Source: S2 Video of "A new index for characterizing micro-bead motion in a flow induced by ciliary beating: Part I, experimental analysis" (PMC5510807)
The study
The authors brush nasal epithelial cells from patients with chronic airway infections (cystic fibrosis and primary ciliary dyskinesia ruled out), suspend them in a water-like survival medium without mucus, and film ciliated edges with 4.5 µm polystyrene micro-beads added as tracers of the surrounding fluid. They measure ciliary beating and bead motion and compare them with a numerical model.

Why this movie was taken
It is one of three example bead-tracking movies, from patient 4. Single panel, brightfield, ×40 objective, room temperature, no fluorescent marker; the ciliated edge of a cell cluster is viewed side-on in the focal plane. Original recordings were 358 frames per second, 1,800 frames of 256 × 192 pixels at 0.32 µm per pixel. This file has 151 frames at 640 × 480; how they map to real time is not stated. If the whole field is shown, one pixel is about 0.13 µm. No clock or scale bar.

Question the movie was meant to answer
How do the cilia on this edge beat, how densely do they cover it, and how, if at all, do nearby beads move?

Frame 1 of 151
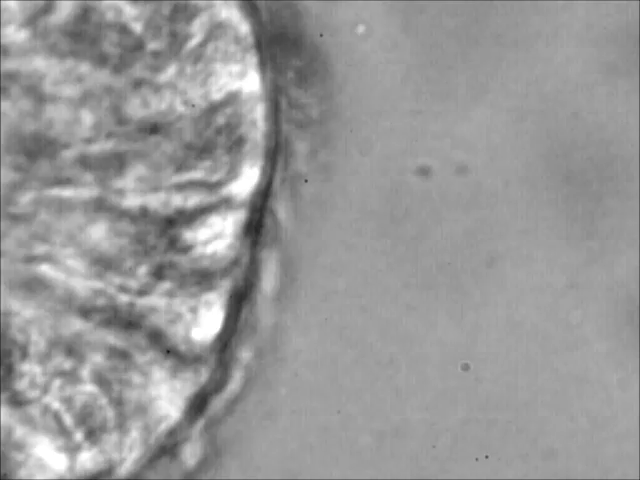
This is the edge of a living human nasal epithelium cluster, with columnar cells side by side and their apical surfaces facing the fluid. The lateral borders run inward from a smooth, dark apical boundary, where the membrane and the basal-body layer that anchors the cilia should lie. In healthy airway epithelium, each multiciliated cell carries a couple of hundred cilia about 6–7 µm long. Axonemal dynein slides their microtubule doublets to drive a fast power stroke and a slower recovery stroke, and coordination between neighbours turns this into directional flow. With mucus absent, the experiment asks how well the beat moves a water-like fluid, using beads as tracers.

The cluster looks intact, with a continuous apical border, but its ciliary cover appears uneven. Toward the upper end, a diffuse tuft extends roughly 7 µm from the border, about one cilium length; farther down, only a low, pale fringe hugs the surface, suggesting sparse, strongly bent or out-of-plane cilia. The small particles offshore appear only 1–2 µm wide if the whole field is shown, too small for in-focus 4.5 µm beads, so they may be debris. A single frame cannot show whether the cilia are beating or the fluid is moving.

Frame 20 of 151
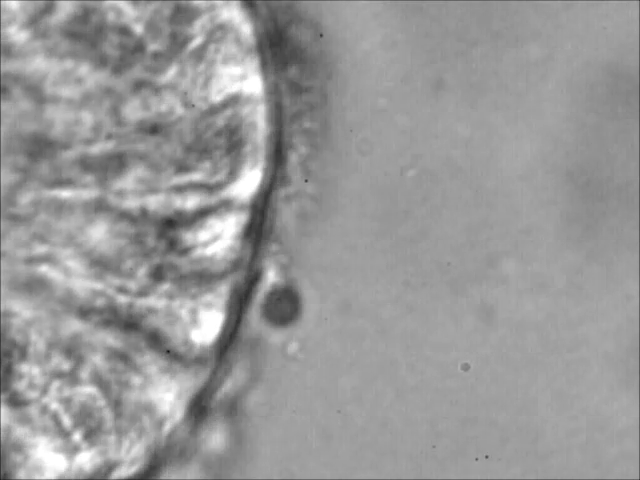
The cilia are beating and driving fluid along the epithelial edge in pulses. Their fringe changes shape between sampled frames while the cell bodies stay put, so axonemal bending, not cluster movement, explains the change. A tracer bead enters from the upper end, veers to within about one cilium length of the apical membrane and travels more than 30 µm along it, averaging about 2.5 µm per frame. It advances in jumps of about 4–6 µm separated by near-stops or short backward steps, repeating every two to three frames, as expected if power strokes carry it forward and recovery strokes partly undo the move.

A speck more than 20 µm out steps forward in time with the bead, only more gently. The pulses therefore spread through the fluid, although cilia may also push the bead directly. Two specks offshore average less than half the bead's speed; near a passive wall, background flow would instead be slowest, so the cilia are probably the pump.

The bead's apparent diameter, about 4.5 µm, supports the whole-field scale, and its shift from bright-centred to uniformly dark suggests it also moves through focus. The earlier sparse-looking cover was probably partly stroke phase, since the tuft now reaches farther down the edge. The stepping reveals a beat rhythm, but so few frames per cycle could disguise a faster one, so the true frequency stays unknown.

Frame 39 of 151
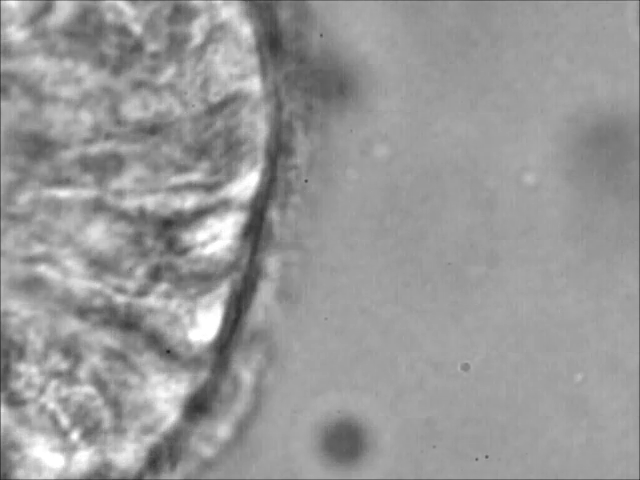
The ciliary current is now carrying the bead away from the epithelium. The bead hugs the apical surface briefly, its centre about 4 µm out, then turns outward and ends nearly 20 µm away. Its average speed, about 2.5 µm per frame on the approach, is roughly halved to 1.1–1.3 after it turns and reaches 0.9 by the end. The forward-and-back stepping also fades as it leaves ciliary reach, as expected if individual strokes move it most strongly near the membrane. The apical border curves away here, so the bead probably follows a stream separating from the cilia; an outward push from a power stroke could have started the turn. An offshore speck also moves down-edge and outward, which favours a broad stream. Its speed is close to the departing bead's, so flow weakens less with distance here than the earlier comparison suggested. The bead's growing blur shows that it is also leaving the focal plane, so these speeds are minimum values.

The lower cells now extend an arched fringe about 6 µm out, correcting the first note's suggestion of sparse cover there. A blurred dark body emerging beside the upper cilia may be another bead entering the same stream.

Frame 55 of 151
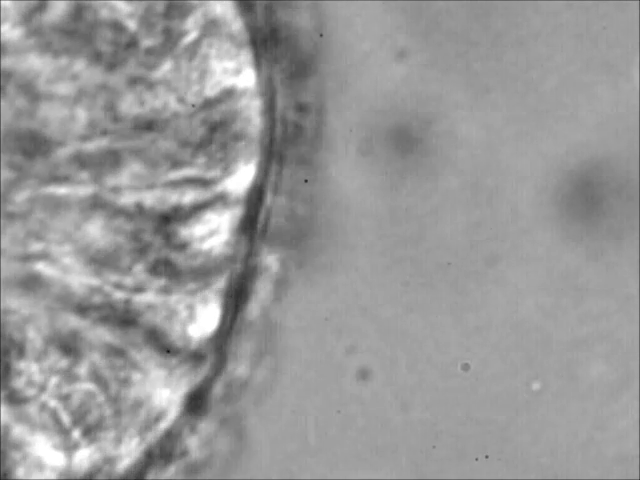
The cilia keep pumping fluid down the edge, but the current varies with distance and depth. Among tracers near focus, one speck moves in from about 16 to 14 µm beside the middle cells at roughly 1.9 µm per frame, then turns outward past the lower cells at 1.4. This bend resembles the first bead's, but far beyond the tips, so the flow can turn a particle without ciliary contact. Another speck about 35 µm out makes 0.8, fitting flow that weakens away from a ciliary pump and tempering the last note's suggestion of little decay.

The dark body beside the upper cilia now behaves as a second bead: it leaves about one cilium length from the membrane and reaches about 17 µm at a steady 0.7 µm per frame, blurring further. It lags specks at similar distances and moves more obliquely, probably because it rides a different layer of a three-dimensional flow. A far, defocused body drifts down-edge and slightly inward, perhaps supplying fluid to replace what the cilia expel. The first bead has exited.

The upper fringe now spans 6–7 µm while the lower arch has faded, so neighbouring cells are probably at different stroke phases; a travelling metachronal wave cannot be established here.

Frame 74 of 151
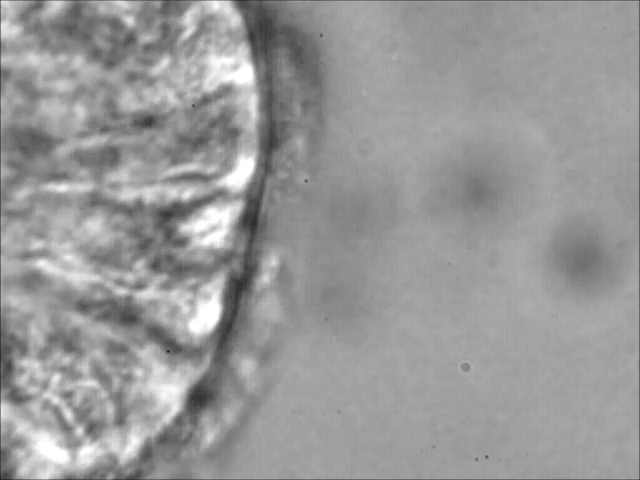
The cilia sustain a current that runs down the edge and outward, and they now shed two more faint, defocused bodies. These emerge beside the upper and middle cilia and drift offshore, so the outward stream is recurrent, not peculiar to one bead. They are probably beads at another depth.

The second bead continues obliquely to about 27 µm from the membrane, slowing slightly to 0.6 µm per frame and blurring further. A speck off the lower cells travels at about 1.2 µm per frame and another, roughly 40 µm out, at 0.7, again fitting decay away from a ciliary pump. The far body moves at 0.4 and sharpens, so it is nearing focus; it runs almost parallel to the edge, without clearly approaching it, which weakens my earlier suggestion of replacement inflow.

Lower cells again extend a 6–7 µm fringe, while the middle fringe has thinned. Curved bundles appear and flatten between samples, consistent with beating at different phases, but frequency and wave direction remain unresolved.

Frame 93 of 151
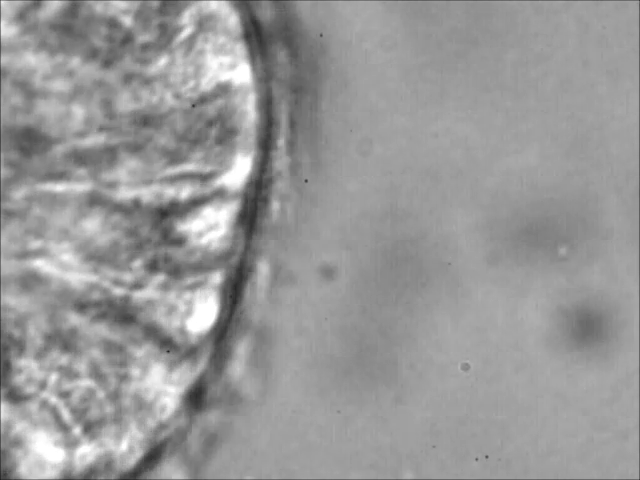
In the focal plane near the surface, the cilia again draw fluid toward the upper cells and send it away past the lower ones. A new speck, about 2 µm wide and so probably debris, enters about 12 µm from the membrane, converges to within 8 µm, just beyond ciliary reach, then turns outward to about 11 µm. This revives the replacement inflow that the last note doubted, though near the epithelium rather than at the far body. The pattern is local: the second bead left the upper cilia outward at another depth. Because the speck probably stays beyond the tips, the fluid can turn it without ciliary contact.

The speck averages about 1.8 µm per frame, while another nearly 40 µm out makes 0.8, supporting decay away from a ciliary pump. The second bead, not much nearer, makes only about 0.55 and is still blurring, so depth probably matters too. The far body stays near 0.5, and the gap to the edge widens by about 3 µm, so it is no longer quite parallel.

The lower cilia repeatedly arch and flatten, and the upper bundles now lie nearly along the membrane, as expected of bent cilia mid-cycle; the stroke phase remains uncertain.

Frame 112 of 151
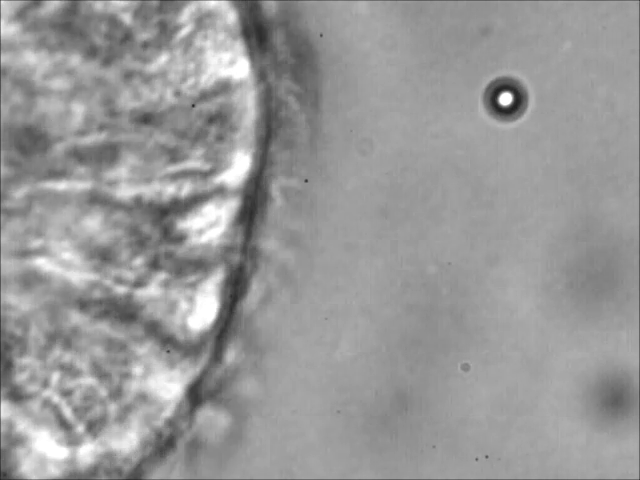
The ciliary current reaches well beyond the cilia and carries a full-sized bead more than 30 µm from the membrane. This bead enters at the upstream end and travels down-edge at a steady 0.9 µm per frame, with slight inward drift that brings it from about 35 to 31 µm from the apical border. That supports inflow along the upper cells, on a broader scale than the near-surface speck showed. Small specks at similar distances made 0.7–0.9, so the bead is probably a passive tracer here, with its motion set by local flow rather than size or ciliary contact. Its narrowing bright centre suggests some movement in depth too.

Farther downstream, the second bead and the far body make about 0.5 and both move outward; the far body is therefore no longer parallel to the edge, as earlier notes had it. Inflow above and outflow below suit a pump of limited length.

The upper cilia again show fine curved bundles reaching about 6 µm, while the lower ones arch and flatten, so beating continues in both regions.

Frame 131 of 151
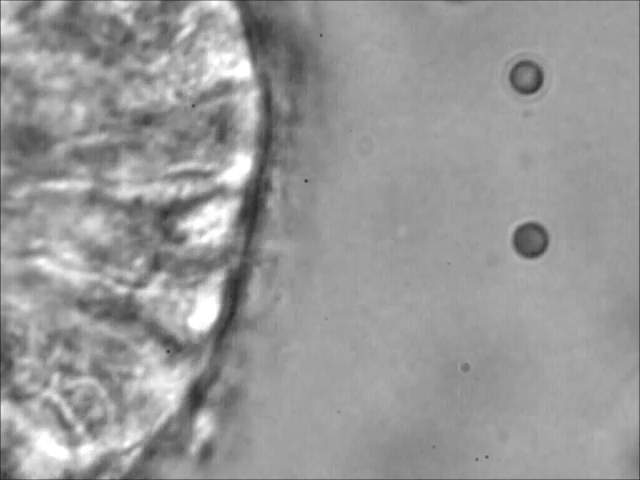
The cilia sustain a steady current far from the epithelium, and two full-sized beads now ride it in tandem. The bead already in view travels about 18 µm down the edge at about 1 µm per frame, first inward to about 30 µm from the apical membrane, then outward to about 36 µm as the border recedes. A second follows at 0.9, keeping about 21 µm behind, and a faint speck between them moves at a similar speed. This agreement across sizes strengthens the view that these are passive tracers, beyond direct ciliary contact. The follower also sways by a few tenths of a micrometre, toward and away from the edge, about every two to three frames. This matches the first bead's stepping rhythm, so a faint pulse of the beat probably reaches more than 30 µm offshore.

Both beads change from bright-centred to more uniformly dark while the cells stay in focus, so they probably share a drift in depth, from flow or settling. Beside the upper cells, the speck veers outward from about 28 to 33 µm, whereas the follower keeps about 33 µm from the border, so my split into upper inflow and lower outflow was too tidy; depth or time probably matters too.

The cilia still bend and flatten along the edge, without a resolvable wave.

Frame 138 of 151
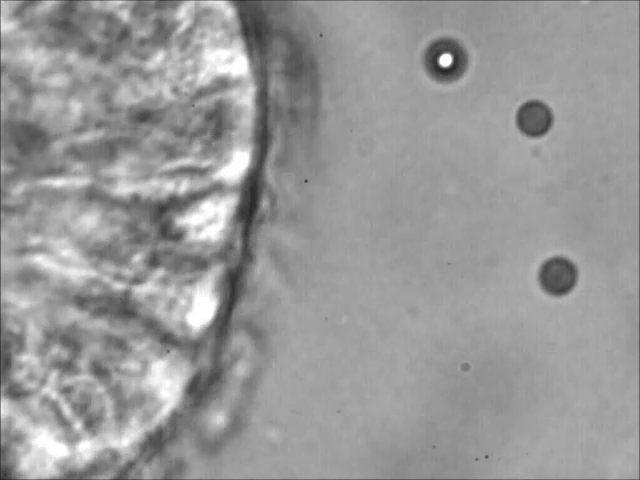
The cilia's current falls off with distance, now shown by three full-sized beads at once. A third bead enters at the upstream end and travels almost straight down-edge at about 1.5 µm per frame, roughly 25 µm from the apical membrane. The two tandem beads, about 34 and 40 µm out, make only about 0.8 as they drift farther outward. Equal bead size rules out size as the cause and fits decay away from a ciliary pump. Distance is not the whole story: the outermost bead is no slower than its neighbour, and the new bead lies at a different focal depth.

The newcomer's bright centre shrinks as it advances, the start of the change seen in the other two, so a shared drift in depth, from flow or settling, is now better supported.

The cilia keep beating: upper and lower fringes finish arched 6–8 µm out while the middle stays thin, so stroke phase probably differs along the edge.

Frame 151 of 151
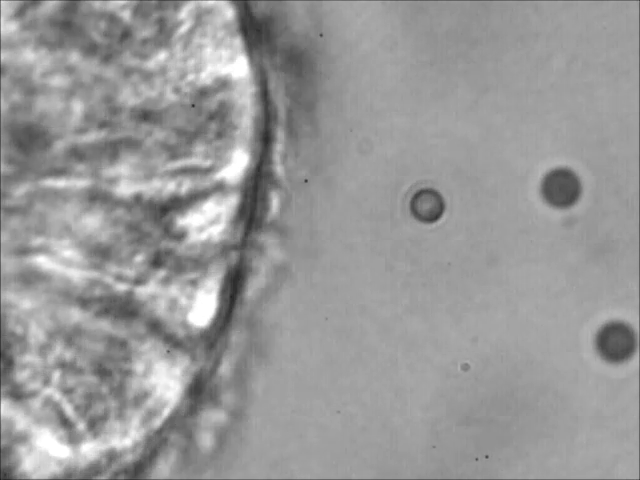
The cilia set up a sheared current, in which one bead now overtakes another. The newest bead starts about 7 µm behind its neighbour and finishes about 2 µm ahead, averaging about 1.45 µm per frame roughly 23 µm from the apical membrane. The neighbour, 34–38 µm out, makes about 0.75, as does the tiny speck beside it. The newcomer holds its speed while its bright centre fades and its outline sharpens, so it is changing depth and nearing focus; distance therefore probably matters more than depth. Most of that fading takes about five frames, against nine or ten for the slower pair. Equal beads should settle equally fast, so the flow itself probably carries them through depth. The outermost bead is still slightly faster than its neighbour at about 0.85, so the decay is not simple.

The newcomer drifts inward about 2 µm while the other two veer outward, so streamlines fan apart along the edge.

The middle cilia now extend about 5 µm, while the upper and lower arches have flattened or dispersed. The middle's earlier thinness was thus probably stroke phase rather than missing cilia, although ciliary density and the true beat frequency remain unmeasurable here.

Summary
Cilia on these nasal cells act as a pulsing surface pump: repeated bending at the apical border drives surrounding fluid down-edge, and viscosity carries that motion far beyond ciliary reach. Times can be given only as frame numbers.

Between frames 1 and 20, a bead passed within a cilium length of the membrane in forward jumps and short backward steps. By frame 39, it was leaving outward where the border curves away. A second bead left the upper cilia and moved outward from about frame 29 to 93, showing that expulsion recurs. Near-surface specks also moved inward, then outward (frames 40–55 and 79–93). From about frame 101, full-sized beads travelled 30 µm or more offshore at roughly 0.7–1 µm per frame. By frame 151, a bead about 23 µm out had overtaken a farther neighbour at 1.45 µm per frame. Flow thus generally weakens with distance, although depth also varies. The fringe kept arching and flattening throughout, and no stretch stayed inactive.

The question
The movie answers this partly. Bead motion is clear: tracers travel down-edge, sometimes approaching and often leaving the epithelium, and nearer ones are generally faster (frames 20–55 and 131–151), as in earlier bead tracking on nasal brushings (PMC4518617). Cilia up to about 6–8 µm long arch and flatten along the upper, middle and lower edge (frames 39, 93, 131 and 151). Cover looks broadly continuous over time, because early gaps later filled, but overlapping cilia prevent a density measurement.

The beat shows as a rhythm of about 0.4 cycles per frame along much of the upper and middle fringe, matched by the first bead's steps (0.42) and, faintly, by a bead 33 µm offshore (0.41). The lower fringe is nearer 0.37 and its lowest stretch about 0.49, so the whole edge probably does not beat as one. If the file replays all 1,800 original frames in real time, about 30 frames per second, 0.41 would mean roughly 12 Hz, close to healthy nasal cilia at room temperature (12.0 ± 3.3 Hz, PMC8305583). That time base is a guess, and sparse sampling could disguise a faster beat. Stroke direction, a metachronal wave and absolute speed remain unread. The cilia are the probable pump, and the shared rhythm strengthens that, but background flow was not measured independently.

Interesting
First, the cluster creeps about 1–2 µm up-edge, mostly between frames 50 and 100, while only its upper and middle parts move inward. Uneven movement suggests slow rotation or deformation rather than stage drift alone. It could be recoil against the down-edge flow, but confidence is low; track the cluster against coverslip-fixed marks before and after stopping the cilia.

Second, successive beads change focus in the same sequence while the cells stay sharp (frames 6–13 and 112–151). Faster beads change in fewer frames: about four for the first, nine or ten for the tandem pair. Settling should be equal for equal beads, so three-dimensional flow is the likelier cause, with moderate confidence; calibrated defocus tracking with density-matched beads would test it.

Third, the first bead comes within ciliary reach, jumps back and forth at the beat rhythm, then escapes rather than sticking (frames 6–39). Without mucus, beating may keep particles from settling on the epithelium. The escape is clear, but whether contact or flow ejected it is uncertain. High-speed tracking with and without added mucus, and with beating arrested, would test this.

